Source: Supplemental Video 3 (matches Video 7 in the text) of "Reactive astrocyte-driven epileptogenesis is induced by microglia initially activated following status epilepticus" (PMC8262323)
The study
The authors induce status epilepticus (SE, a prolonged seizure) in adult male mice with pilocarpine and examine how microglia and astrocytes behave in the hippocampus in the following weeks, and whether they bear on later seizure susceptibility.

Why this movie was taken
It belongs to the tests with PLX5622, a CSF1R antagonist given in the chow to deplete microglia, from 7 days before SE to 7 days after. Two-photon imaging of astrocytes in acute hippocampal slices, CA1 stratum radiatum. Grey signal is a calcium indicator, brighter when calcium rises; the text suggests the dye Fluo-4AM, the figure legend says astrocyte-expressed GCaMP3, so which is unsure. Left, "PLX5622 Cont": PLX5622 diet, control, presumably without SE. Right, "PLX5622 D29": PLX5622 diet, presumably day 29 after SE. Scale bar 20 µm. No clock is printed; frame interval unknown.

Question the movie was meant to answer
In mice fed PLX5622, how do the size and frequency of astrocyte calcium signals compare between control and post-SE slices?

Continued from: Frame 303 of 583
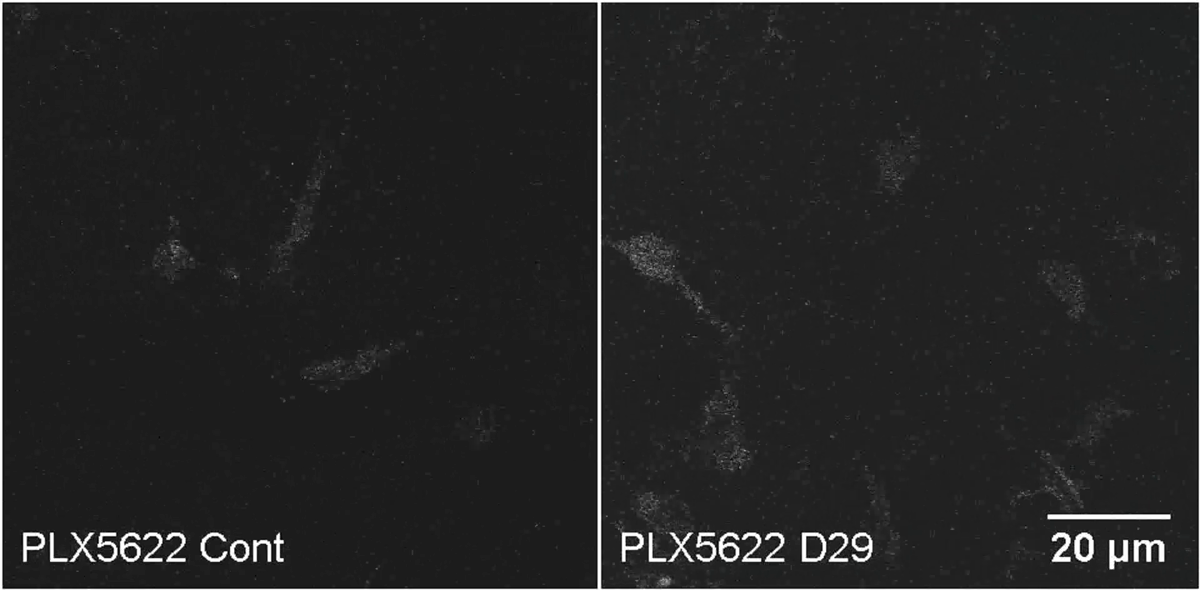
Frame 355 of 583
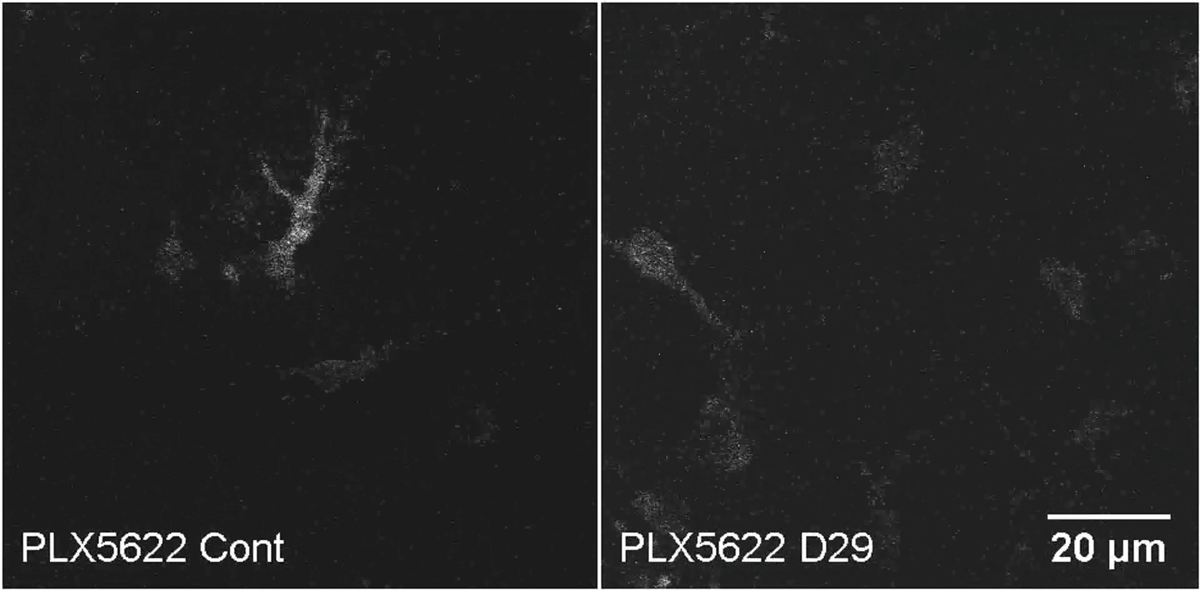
The first elongated control astrocyte, the one with the side branch, now fires the clearest calcium transient in its slice. Its processes signal first: the far process doubles around frames 343 to 346 and again from 350, a patch of fine processes beside the cell rises at 352, and the side branch at 353, all before the trunk begins to climb at 354. At 355 the trunk, side branch and far process are bright together. This suggests that local signals gathered in the processes until release through IP3 receptors became regenerative and filled the cell.

The small spot toward the compact soma also brightens and is probably one of this cell's branches cut across by the plane. The compact soma does not follow, and the second elongated cell has already faded, so there is no spread to other bodies yet.

After SE, the forked process peaks around frames 305 to 308 and is gone by about 318, confirming a brief local event. A patch at the tissue edge rises abruptly from about 322 and peaks around 329 to 338, but is still clearly raised at 355, so this territory holds a plateau rather than firing briefly. Strong signalling is not exclusive to the post-SE slice.

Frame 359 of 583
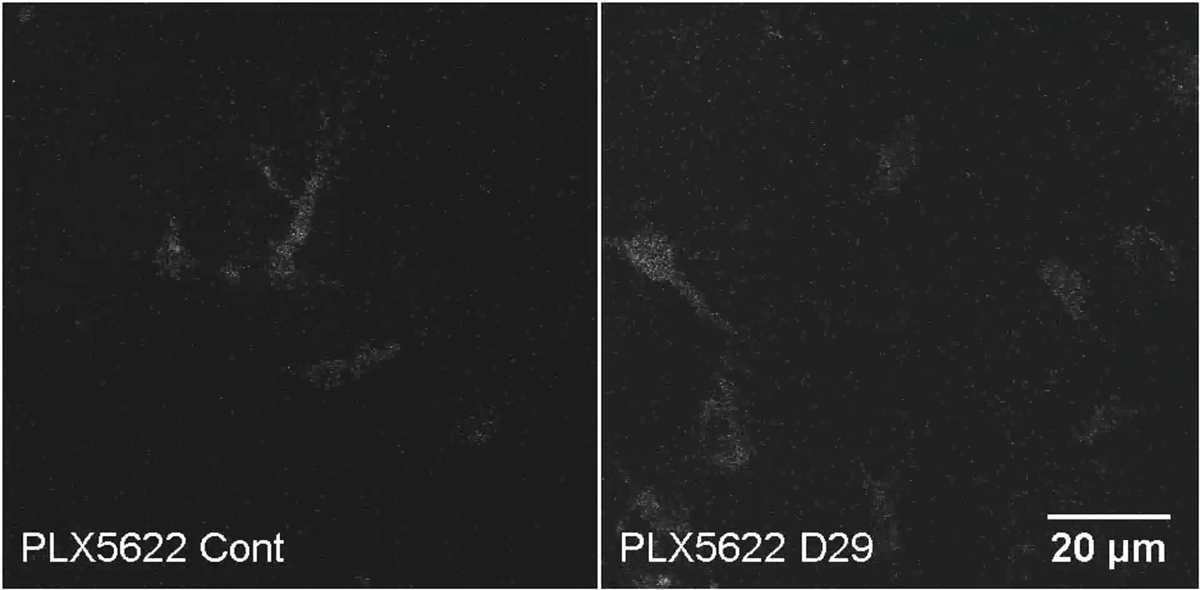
The control astrocyte's transient now reaches its other end and then clears. Calcium is highest in the mid-trunk at frame 355, fills the broad lower end at 356, and by 357 the side branch and far process are dimming while that end stays bright. Coming after the early branch signal at 346, this order supports release starting in the processes and travelling toward the lower end, each released pulse priming the next IP3 receptors.

The small spot toward the compact soma peaks at 356 to 357, in step with the lower end, and a short branch appears beside that end at 357. Both are probably this cell's own processes, the spot being one cut across by the plane. By 359 most of the excess is gone, a faster fall than in the first post-SE event, although one cell each cannot show a difference in clearance.

Neither the compact soma nor the second elongated cell follows convincingly, so the signal stays local. Post-SE astrocytes show only flicker.

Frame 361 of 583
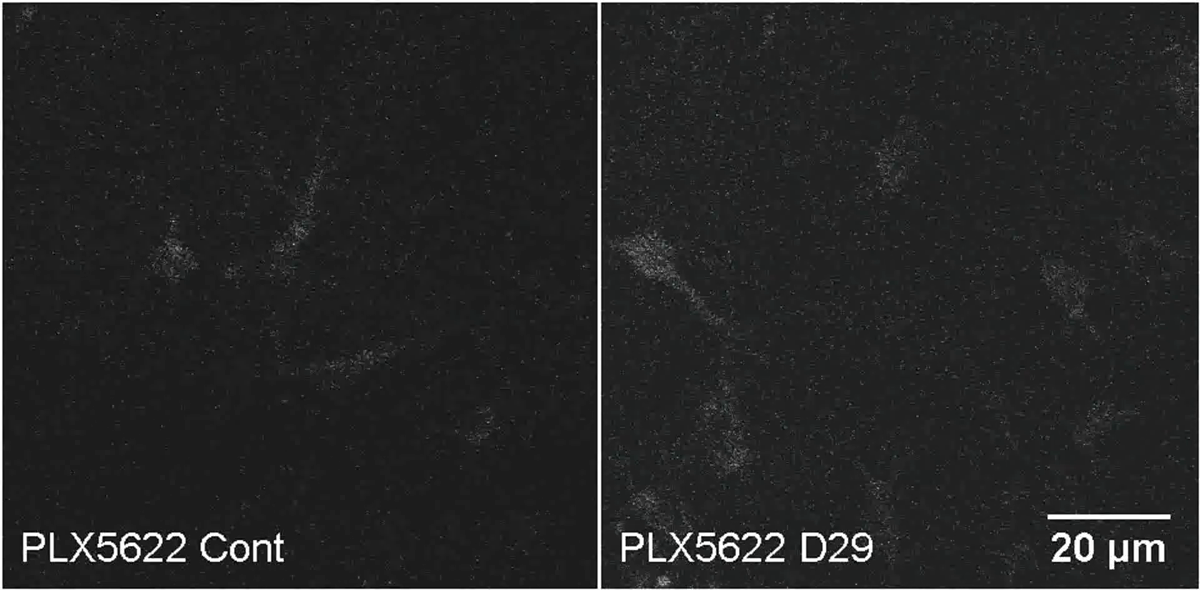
The first elongated control astrocyte is in the tail of its transient, clearing the last of its calcium. The side branch and far process weaken at frame 360 and are barely traceable by 361, while the trunk dims but stays visible. Thin processes have more pump-bearing membrane for their volume, so SERCA and plasma-membrane extrusion could empty them sooner. They also hold less indicator, however, and the extra grain at 361 in both slices hides faint structure, so earlier clearance is not proven. The spot toward the compact soma fades as well, consistent with its being part of this cell.

The compact soma looks slightly fuller at 361. A delayed response through gap junctions or released ATP would look like this at its start, but so would flicker, so it needs a further climb. The second elongated cell holds steady.

Post-SE astrocytes, including the linked pair, stay near baseline with no new event.

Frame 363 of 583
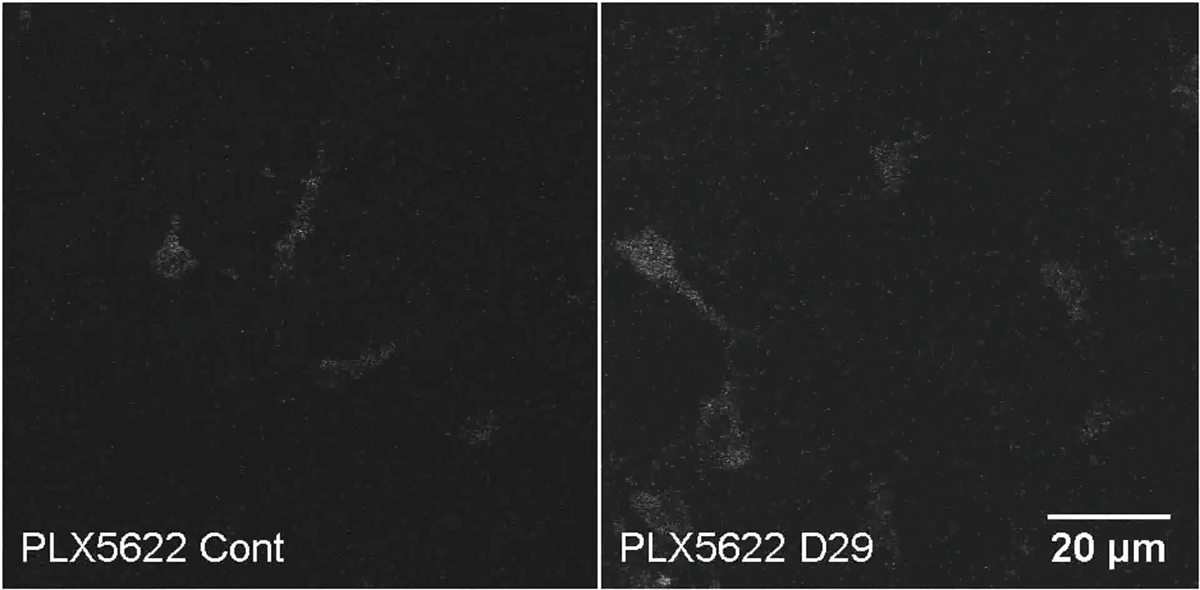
The first elongated control astrocyte has finished its transient. Its trunk stays faintly visible through frame 363, but the side branch and far process do not return even though the background grain drops. Their loss at frame 361 was therefore probably real calcium clearance rather than structure hidden by noise, although signal this weak could also fall below detection.

The compact soma holds the fullness it reached at frame 361, about a third above its level before the neighbour fired, so a modest rise has followed the neighbour's peak by several frames. Gap-junctional IP3 or released ATP could produce that delay, but so could shared input or a rise of its own, since this soma has risen when its neighbour was quiet. The second elongated cell dims slightly and shows no such response.

Post-SE astrocytes remain near baseline. The linked pair's process and the lower cell's ring-like outline look crisper only because the grain has fallen; neither soma brightens.

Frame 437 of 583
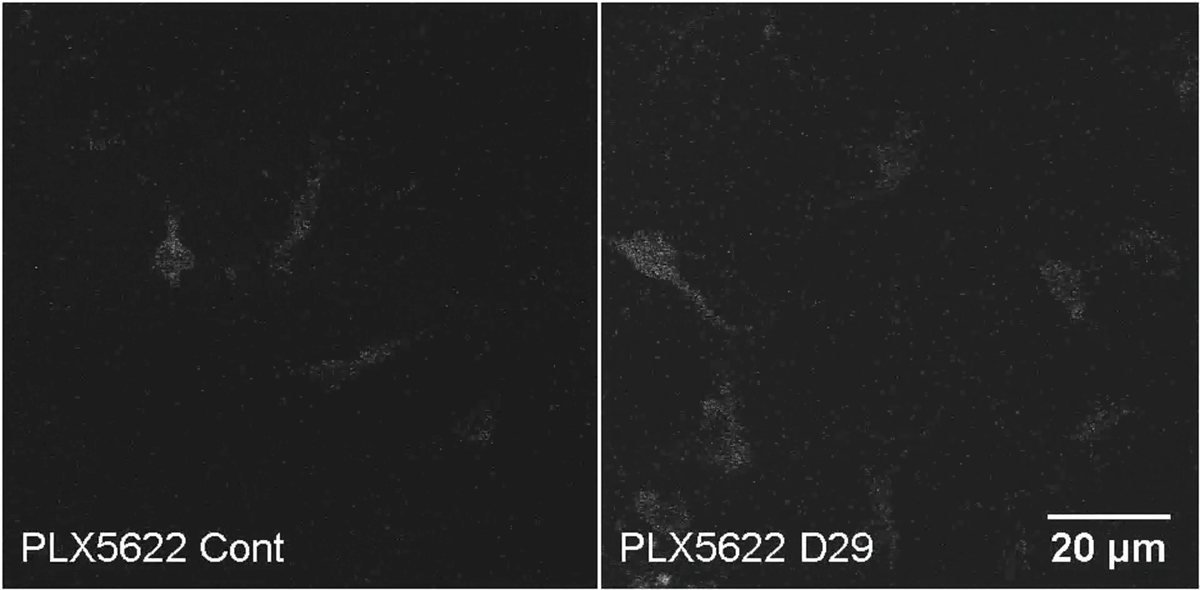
The compact control astrocyte is starting its own calcium transient. It was near rest from about frame 380 to 431. Its short upper process then brightens from about 432 and is strong by 434, a frame or two before the soma, which is clearly raised at 437. That lead suggests release beginning in the process and entering the cell body. Its elongated neighbours do not brighten, and it comes about 80 frames after the neighbour's transient, so it is unlikely to be a delayed response to it.

The first elongated cell shows a separate local event: its side branch brightens alone around frames 425 to 430 while the trunk stays flat. A patch between this cell and the compact soma rises around 388, and patches beyond the compact soma signal around 400 to 420 and 420 to 436, probably in fine processes.

After SE, a process near the field edge signals around frames 361 to 376, and the edge patch that rose earlier stays above rest with a second, smaller peak near 412. The linked pair holds steady and no post-SE soma clearly fires.

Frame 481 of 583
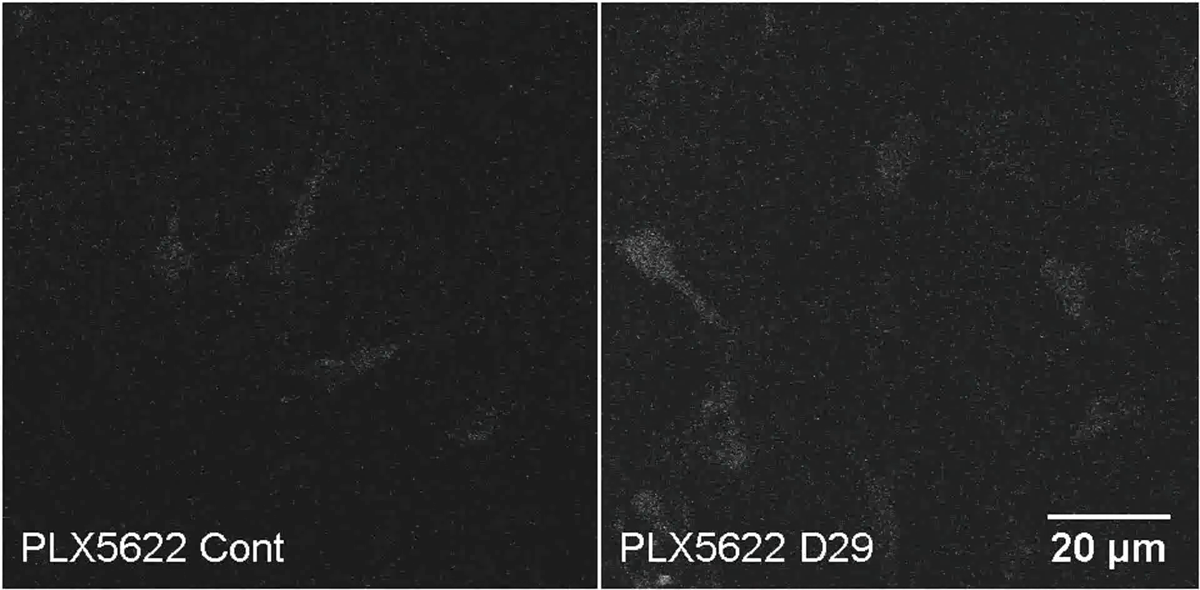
The compact control astrocyte completes a double calcium transient. Its soma peaks at frame 437, dips slightly, peaks again at 443 and is back at rest by about 448. The upper process peaks with the first rise but declines through the second, so the second release probably came mainly from the soma before IP3-driven release stopped and SERCA and extrusion cleared the cytosol. The first elongated trunk does not follow, and the second elongated cell has a small rise around 456, too late and separate to show spread.

Small neuropil patches in the control slice also come and go away from the somata. One at the far side of the compact cell stands out at 444 and has nearly gone by 452; another, between it and the first elongated cell, shows at 452 and 466 but is faint at 459. They are probably brief signals in fine processes, by local release or membrane entry, though their parent cells are unknown.

After SE, no soma clearly fires. The upper central soma's process brightens slightly and briefly around frame 450. A diffuse patch beside that soma is clear at 481; it was already faintly raised by 474, so it is more than the extra grain in both slices.

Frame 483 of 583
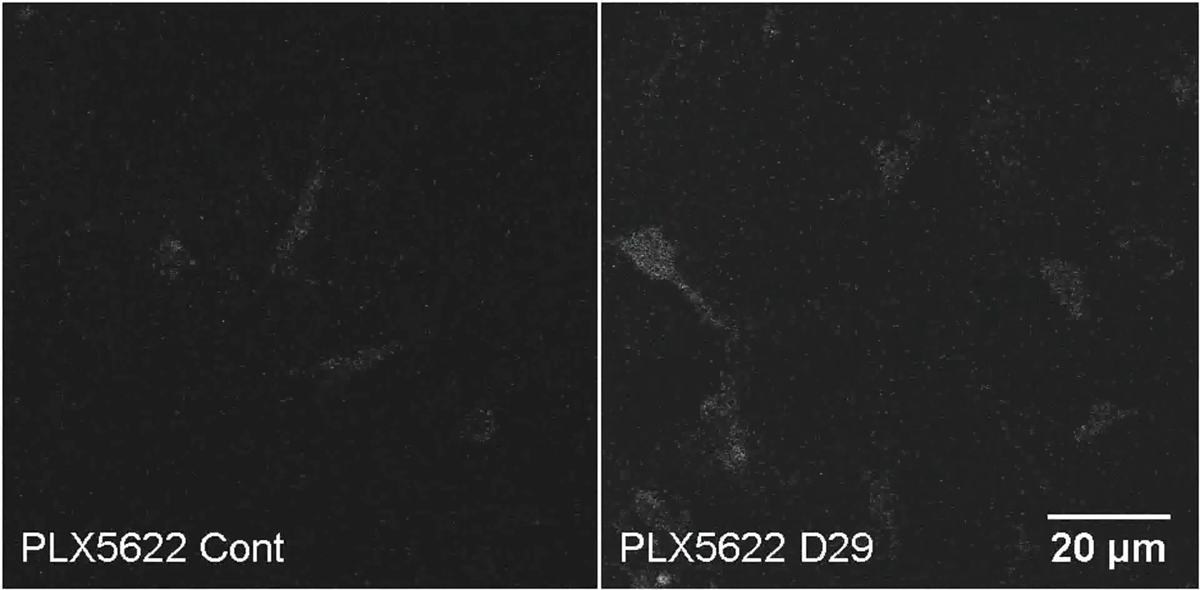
Astrocytes in both slices stay near resting calcium, with no soma starting a clear transient. In the post-SE slice, the diffuse patch beside the upper central soma weakens at frames 482 and 483 but remains well above its resting level after the grain falls. It is therefore probably a real, brief signal in fine processes rather than noise. The soma beside it stays flat, so the signal is not recruiting that cell body.

The linked pair's process can be followed most of the way to the lower cell, but neither soma brightens, so calcium is not visibly passing between them. A small spot at the lower cell's far end is slightly stronger at 483. It could be a local release site, but needs to outlast the flicker.

In control, the small spot between the compact and first elongated cells is still visible at 482 and nearly gone at 483, a change no larger than its usual flicker, while the cell bodies hold or dim slightly.

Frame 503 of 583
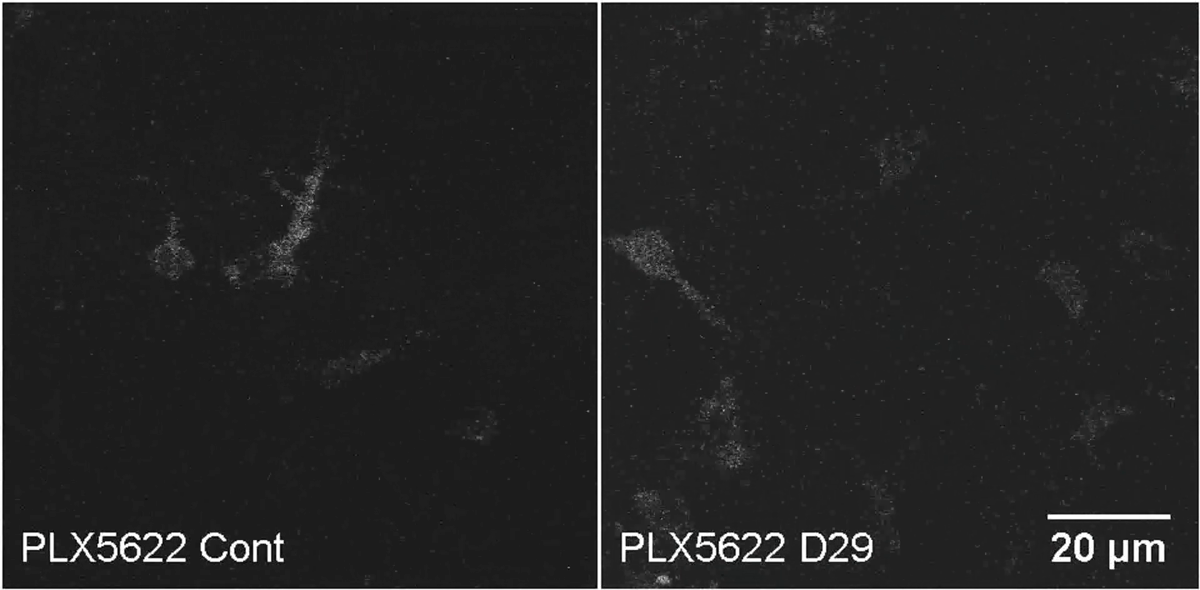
The first elongated control astrocyte fires a second calcium transient, about 150 frames after its first, so its stores have refilled enough to release again. This time the event starts at the opposite end. The broad lower end and the small spot toward the compact soma jump at frame 501, the trunk follows at 502 to 503, the side branch rises only weakly and the far process stays at rest. In the first event the far process and side branch led and the lower end came last. Calcium release in this cell therefore has no fixed starting point, and the spot, in step with the lower end both times, very probably belongs to it.

The compact soma and its upper process jump at frame 502, one frame after the lower end. That is the second time this soma has risen as its neighbour fired. Spread through gap junctions or ATP, or an input shared by both cells, would fit, while chance is less likely but not excluded. The second elongated cell does not follow.

After SE, the patch beside the upper central soma is gone by about 490. A diffuse patch at the edge of the field rises from 498 and is strongest at 502 to 503, probably signalling in processes there, while the linked pair stays near baseline.

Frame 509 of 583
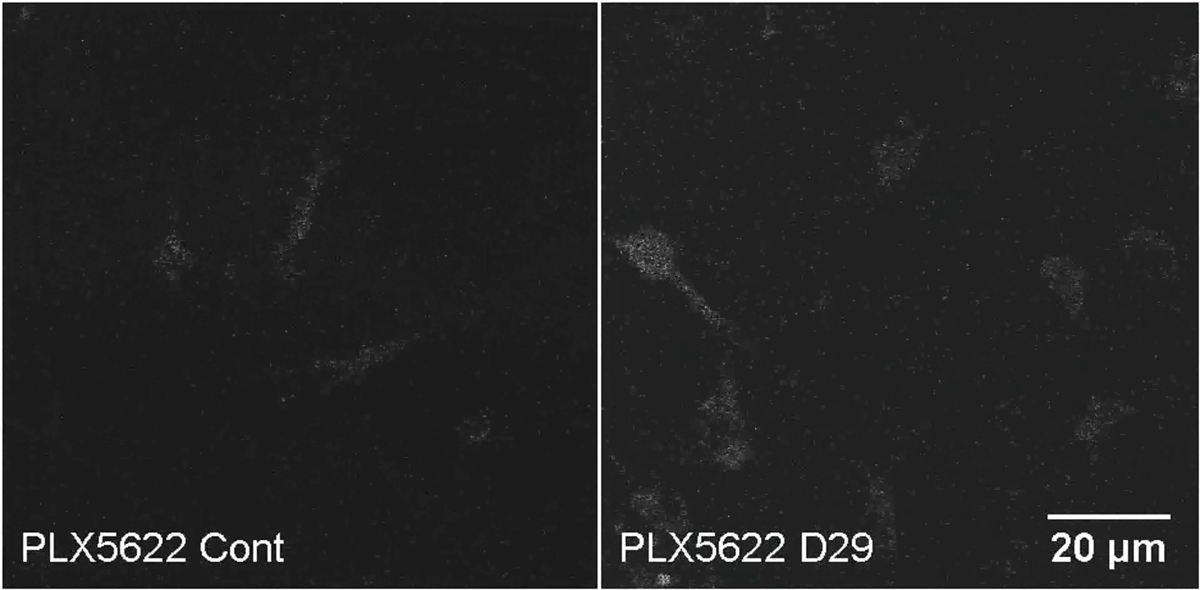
The first elongated control astrocyte is clearing its second calcium transient. Its trunk is still bright at frame 504, then drops sharply by 505 and settles to a faint outline by 509, as expected once IP3-receptor release stops and SERCA and extrusion dominate. The lower end, where this event began, dims between 503 and 504, ahead of the mid-trunk, whereas in the first event it stayed bright last. Order of rise and order of clearance have thus both reversed, which argues that the sequence follows the site of release rather than a fixed difference in clearance between parts of the cell. The side branch is traceable to 505 and nearly lost by 507.

The spot toward the compact soma fades in step, again suggesting it belongs to this cell. The compact soma stays raised to about 506 and is back at rest by 509, completing its own modest rise slightly later than the neighbour. The second elongated cell holds.

After SE, the diffuse patch at the field edge falls by 508, nearly completing a small rise and fall, while the linked pair stays steady.

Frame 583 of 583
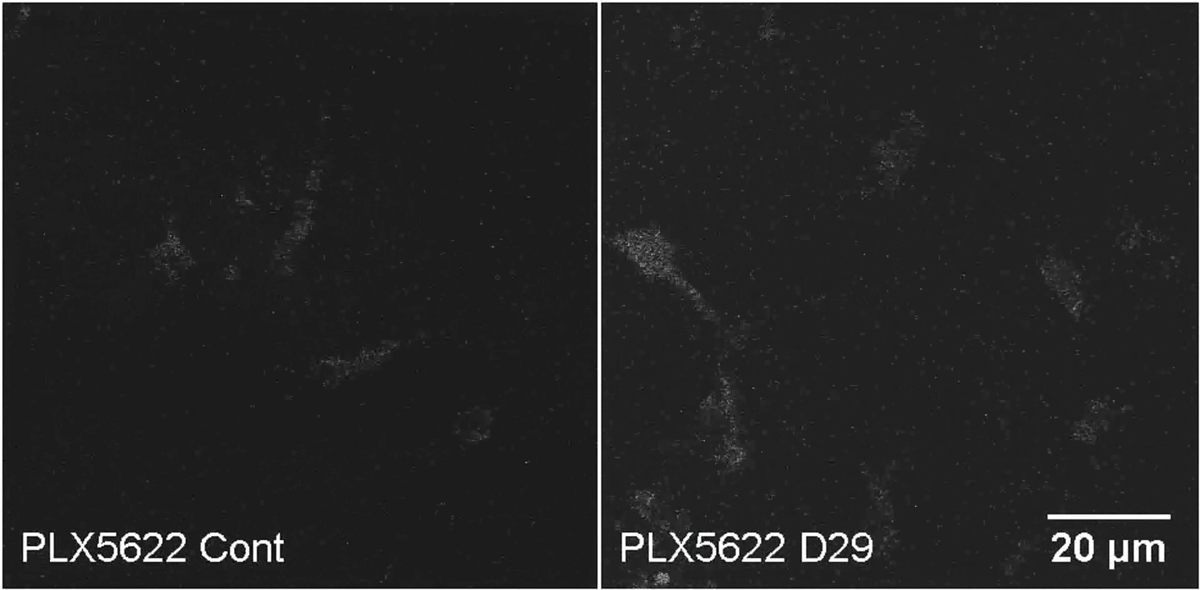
The compact control astrocyte fires again, in a modest transient from about frame 569 to 576. Soma and upper process rise together, peak at 572 and clear within a few frames, again fitting IP3-driven release followed by SERCA and extrusion. The first elongated trunk is quiet, so this soma can fire without its neighbour. A neuropil patch between the two cells brightens repeatedly, around 524, 540, 560 and again toward 583, a persistent site of local signalling.

After SE, the upper central soma's process fires a clear local event from about 541 to 552, peaking at 544 along roughly 10 µm. The same process was weakly active around 450, and the soma stays flat both times. The patch at the tissue edge that rose near 322 returns to rest only after about 520, with a small rebound near 540. The linked pair stays steady.

Overall, clear somatic transients in the post-SE slice were not larger in number than in control; most of its activity was confined to processes and patches. That is compatible with PLX5622 limiting post-SE hyperactivity, but one slice each, without untreated SE in this movie, cannot show it.

